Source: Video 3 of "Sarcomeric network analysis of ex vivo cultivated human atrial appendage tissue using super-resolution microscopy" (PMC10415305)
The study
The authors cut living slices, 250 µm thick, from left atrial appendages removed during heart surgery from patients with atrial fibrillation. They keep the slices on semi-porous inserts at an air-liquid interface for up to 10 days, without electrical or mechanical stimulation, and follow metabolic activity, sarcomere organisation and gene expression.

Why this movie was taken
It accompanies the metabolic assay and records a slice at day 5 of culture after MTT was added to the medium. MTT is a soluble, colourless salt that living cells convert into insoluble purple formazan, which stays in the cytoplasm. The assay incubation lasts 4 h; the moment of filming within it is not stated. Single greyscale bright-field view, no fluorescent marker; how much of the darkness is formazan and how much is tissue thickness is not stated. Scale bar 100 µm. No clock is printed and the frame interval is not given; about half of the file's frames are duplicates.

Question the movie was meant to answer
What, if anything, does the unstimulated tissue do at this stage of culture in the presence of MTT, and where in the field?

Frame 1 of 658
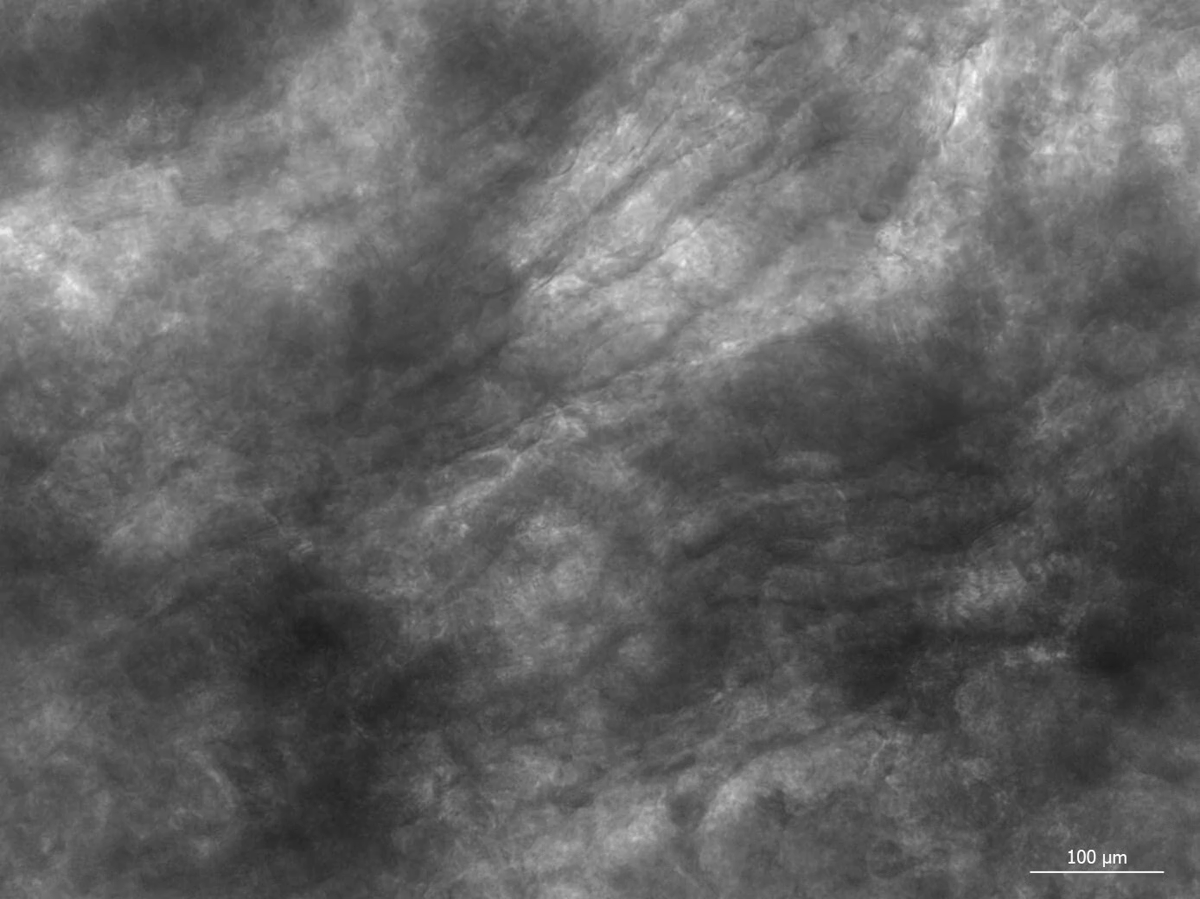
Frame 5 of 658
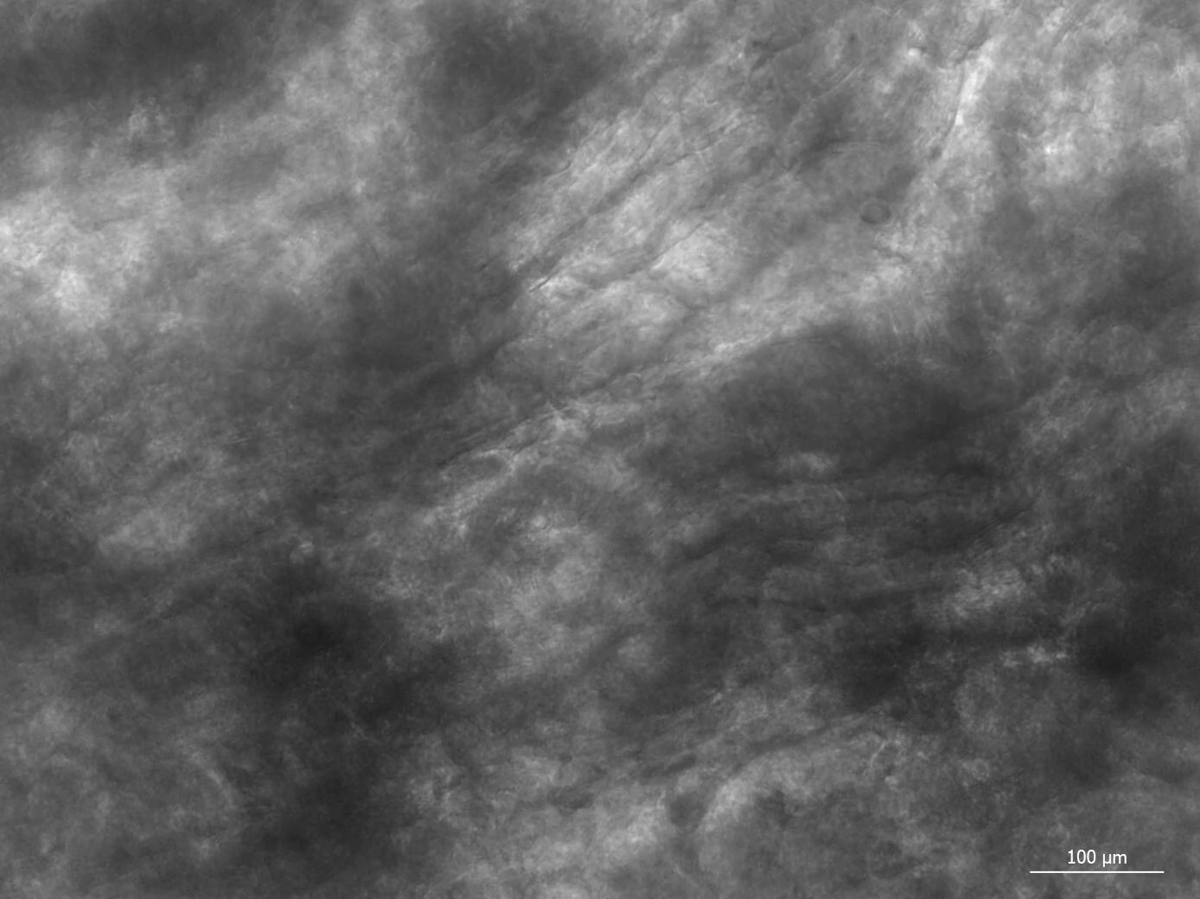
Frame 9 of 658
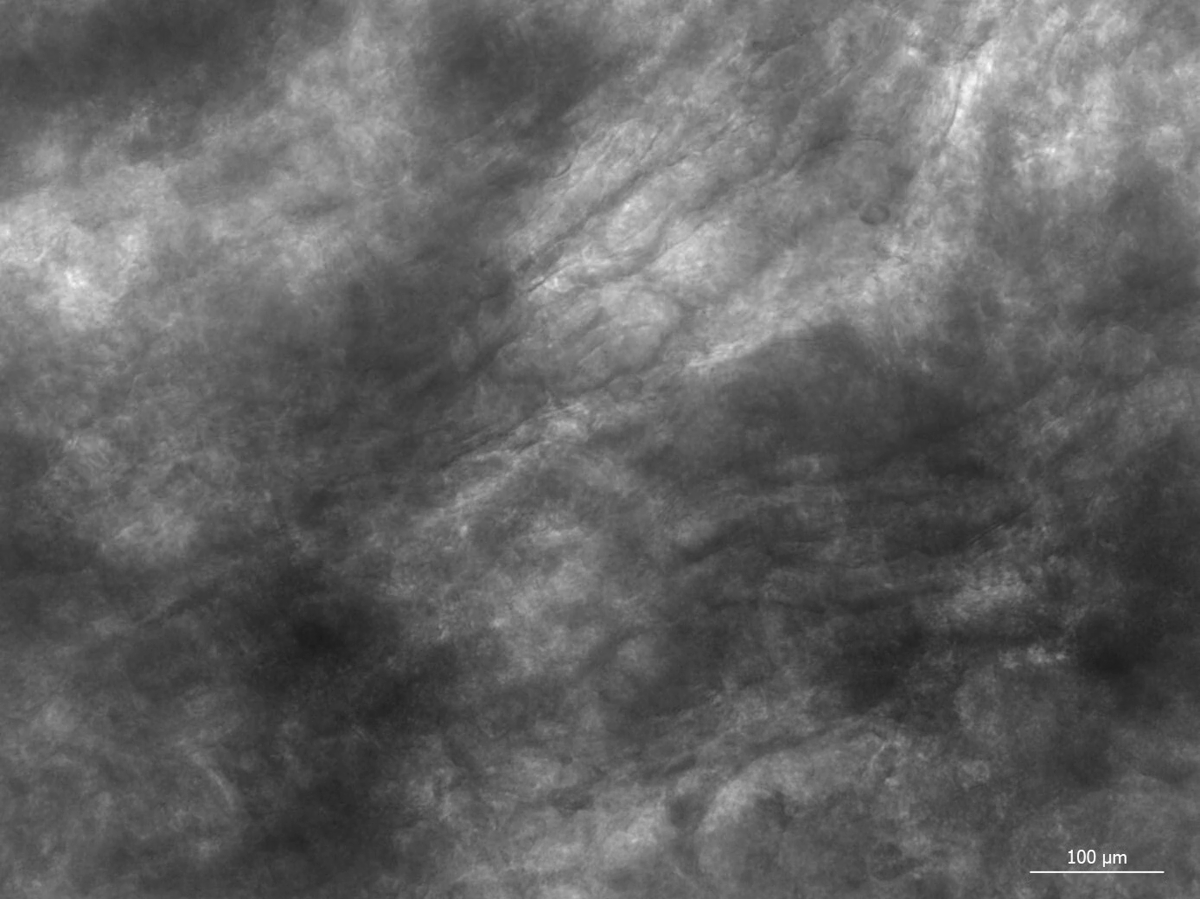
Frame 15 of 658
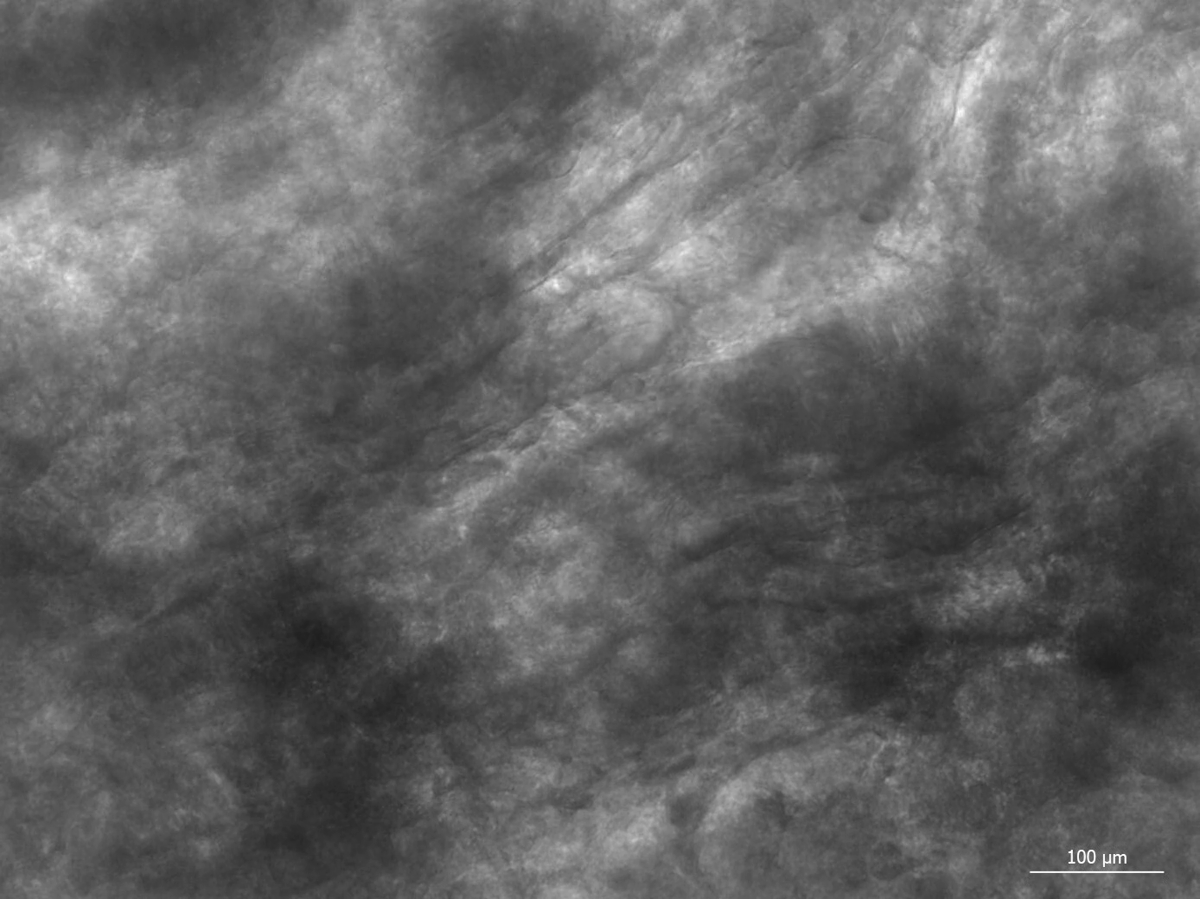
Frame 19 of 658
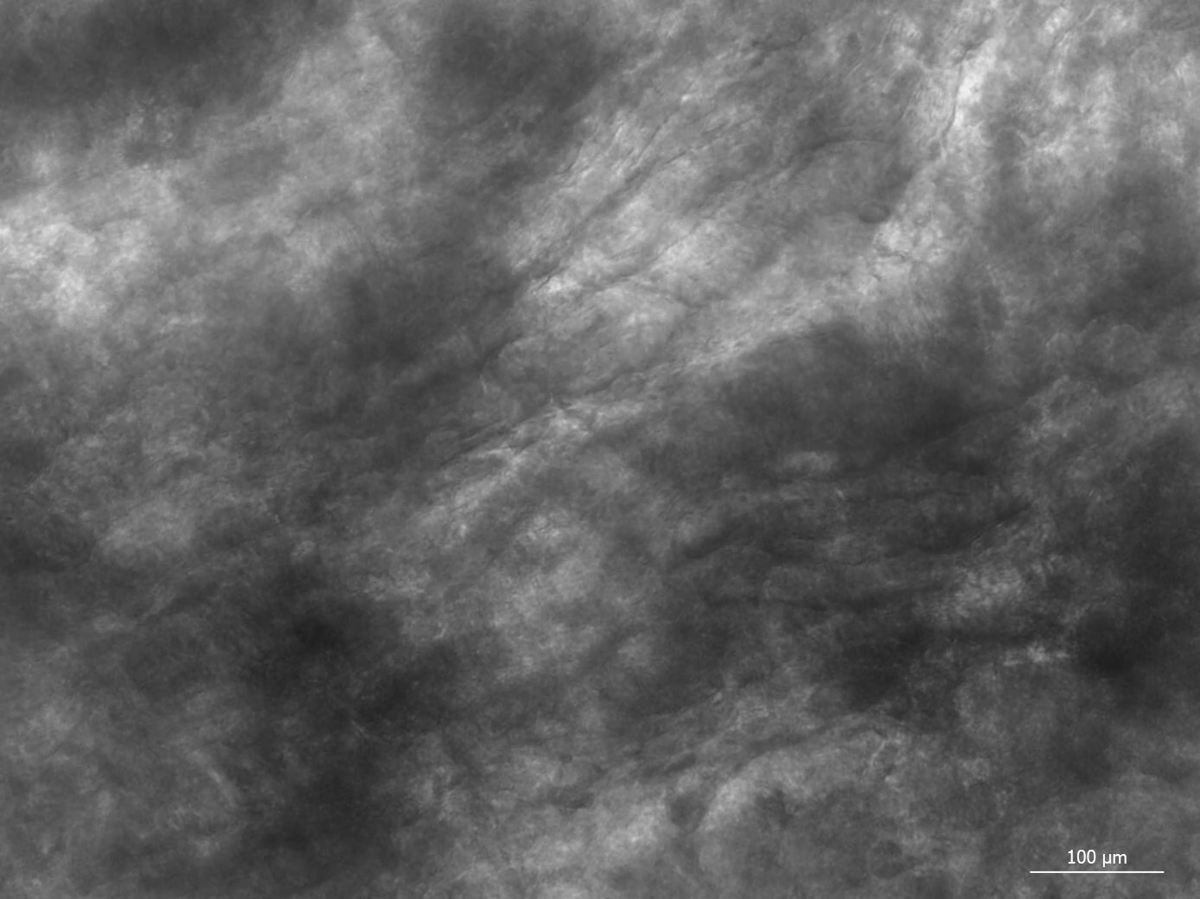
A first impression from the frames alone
A nearly intact moving sheet lies next to tissue that deforms incoherently. The lower tissue swings by about 1 to 2 µm as one sheet over hundreds of micrometres. The strands and far side change differently, with no fixed timing relative to it. The strand direction also changes at this border. I infer a mechanical and perhaps electrical discontinuity: stiff scar or dense muscle carrying one pull, next to loosely coupled bundles. Such a border would matter in tissue from patients with atrial fibrillation, because conduction can fail where fibre direction and coupling change.

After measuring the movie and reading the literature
Uncoordinated twitching tissue drags a quieter neighbour
In one film of a five-day-old slice of human atrium, tissue on one side of a diagonal line twitches strongly and out of step while the other side moves less and more uniformly, roughly as elastic tissue would if it were mainly pulled by its twitching neighbour; a large jump in stiffness is not needed, and an electrical block was not tested.

What could not be tested comes first. One movie of one slice shows this border, with no voltage, calcium, stiffness or staining for the field. Electrical block, scar and cell death are therefore untested, and contraction itself is inferred from tissue-bound motion and the authors' word "beating".

The motion contrast is real. Above the diagonal lower edge of the light strands, 0 of 120 blocks follow the lower sheet (r above 0.5) and 99 of 120 move more than 1.2 µm rms. More than 100 µm below it, 178 of 188 follow the sheet (118 of 128 outside the reference area) and 1 of 188 moves that much. Two trackers agree in 9 of 9 windows, and noise correction changes little. It is not a shaking stage, because the far upper left hardly shares the lower swing.

The first reader's wording needs narrowing. The sheet strains internally, its coherence builds up over about 300 µm, and slow drift supplies some of that coherence. Nor is timing unrelated at the border: held-out motion of the edge band predicts the sheet at r about 0.6, the far upper side at 0.17-0.27.

My preferred reading, about 70%, is mechanical averaging. Out-of-step pulls on one side of an elastic sheet cancel with distance, leaving a weaker, broader motion. A simulated sheet of uniform stiffness, active only above the line, gives nearly the measured raw coherence. Several results limit this. It under-predicts far amplitude. With drift removed, the data are less coherent than the model. Measured border motion predicts far motion above chance but explains little variance, and R2 is negative in some settings. Slight activity below the line, about a tenth of that above, improves the drift-removed fit. A fivefold stiffness step fits worse at all three edge positions tried, but a twofold step or a softer lower side is not excluded. So a large stiffness jump is not needed; a mild one remains possible.

Neither other movie has such a border. A coherent halo around a small beating patch appears clearly in one of the two.

I opened all five figures and the supplement. None plots motion or shows this field; day-5 sarcomere disarray and falling connexin transcript fit poorly coordinated tissue but are averages or other samples. PMC5583397 already sets out passive motion around contractile centres and unsynchronised early centres. What remains new is a single example in human atrial tissue. The asynchrony is the more notable part, but culture age, MTT and slice identity cannot be separated.

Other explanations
1. Stiffness step (first reader's scar or dense muscle; about 20% as a needed contributor). A fivefold stiffer lower side fits worse at all three edge positions tried (raw amplitude error 0.16-0.24 against 0.09-0.13 for uniform). But a twofold step at edge 60 µm (0.109, 0.059) is close to uniform (0.086, 0.052), and a softer lower side (0.3) fits raw amplitude better than uniform at edges 0 and 30 (0.067 against 0.093 at edge 30) while fitting raw coherence worse. So a large step is disfavoured; a mild one in either direction is not excluded.

2. Electrical block at the line: cannot tell. Neighbouring upper patches are out of step; no front is seen arriving or failing. The lower side may be uncoupled, quiet, dead, fibrous or fatty.

3. Lower tissue contracting weakly by itself (about 25% as a minor addition, about 5% as the main source). A 10% activity level improves the drift-removed fit; strain and amplitude fall away from the border, against its being the main source.

4. Whole-field stage motion as main cause (below 5%): slopes on the lower motion are about 1 near the border but 0.1-0.3 in the far upper left. Slow drift does contribute to raw coherence.

5. Rippling liquid surface (below 5%): not expected to follow a tissue edge; not directly tested.

6. Noise or tracking (below 3%): two trackers and noise correction agree. Overlapping layers at different depths could lower upper coherence; depth correction could not be done.

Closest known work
Nearest: PMC5583397 (opened, passages). Optical flow of stem-cell-derived cardiomyocyte sheets with elastic-plate theory: contractile centres move distant passive cells, layers often move passively, convergence separates active from passive, early centres are unsynchronised. Same mechanism and logic. Left as new: one descriptive example in an unpaced human atrial slice, with coherence rising across the border between an incoherent and a quieter territory.

PMC10415305 (opened): the source; reports beating only.

PMC9985600 (opened, passages): human atrial slices, some contracting spontaneously before pacing, with fibrous tissue among myocytes; no motion map in the passages read.

PMC10488113 (opened, passages): slices are heterogeneous in orientation, composition and injury; no motion analysis in the passages read.

PMC6895104 (abstract only): image correlation of beating homogeneity and synchrony.

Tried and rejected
Whole-field motion as the main source. Tracking noise; one script failed on a software error and was rerun. Strong substrate adhesion in the simulation. Fivefold stiffer lower side; 0.3, 2 and 3 also tried at three edge positions, and a mild contrast could not be rejected. Lower activity at 20% or more of the upper drive. A single shared rhythm above the line: block peaks mostly lie between 0.064 and 0.119 cycles per kept frame (10th-90th percentile) with about 20% of power in the peak. Not possible: pacing, voltage imaging, staining, depth correction, a second day-5 movie, and any value in seconds or hertz.

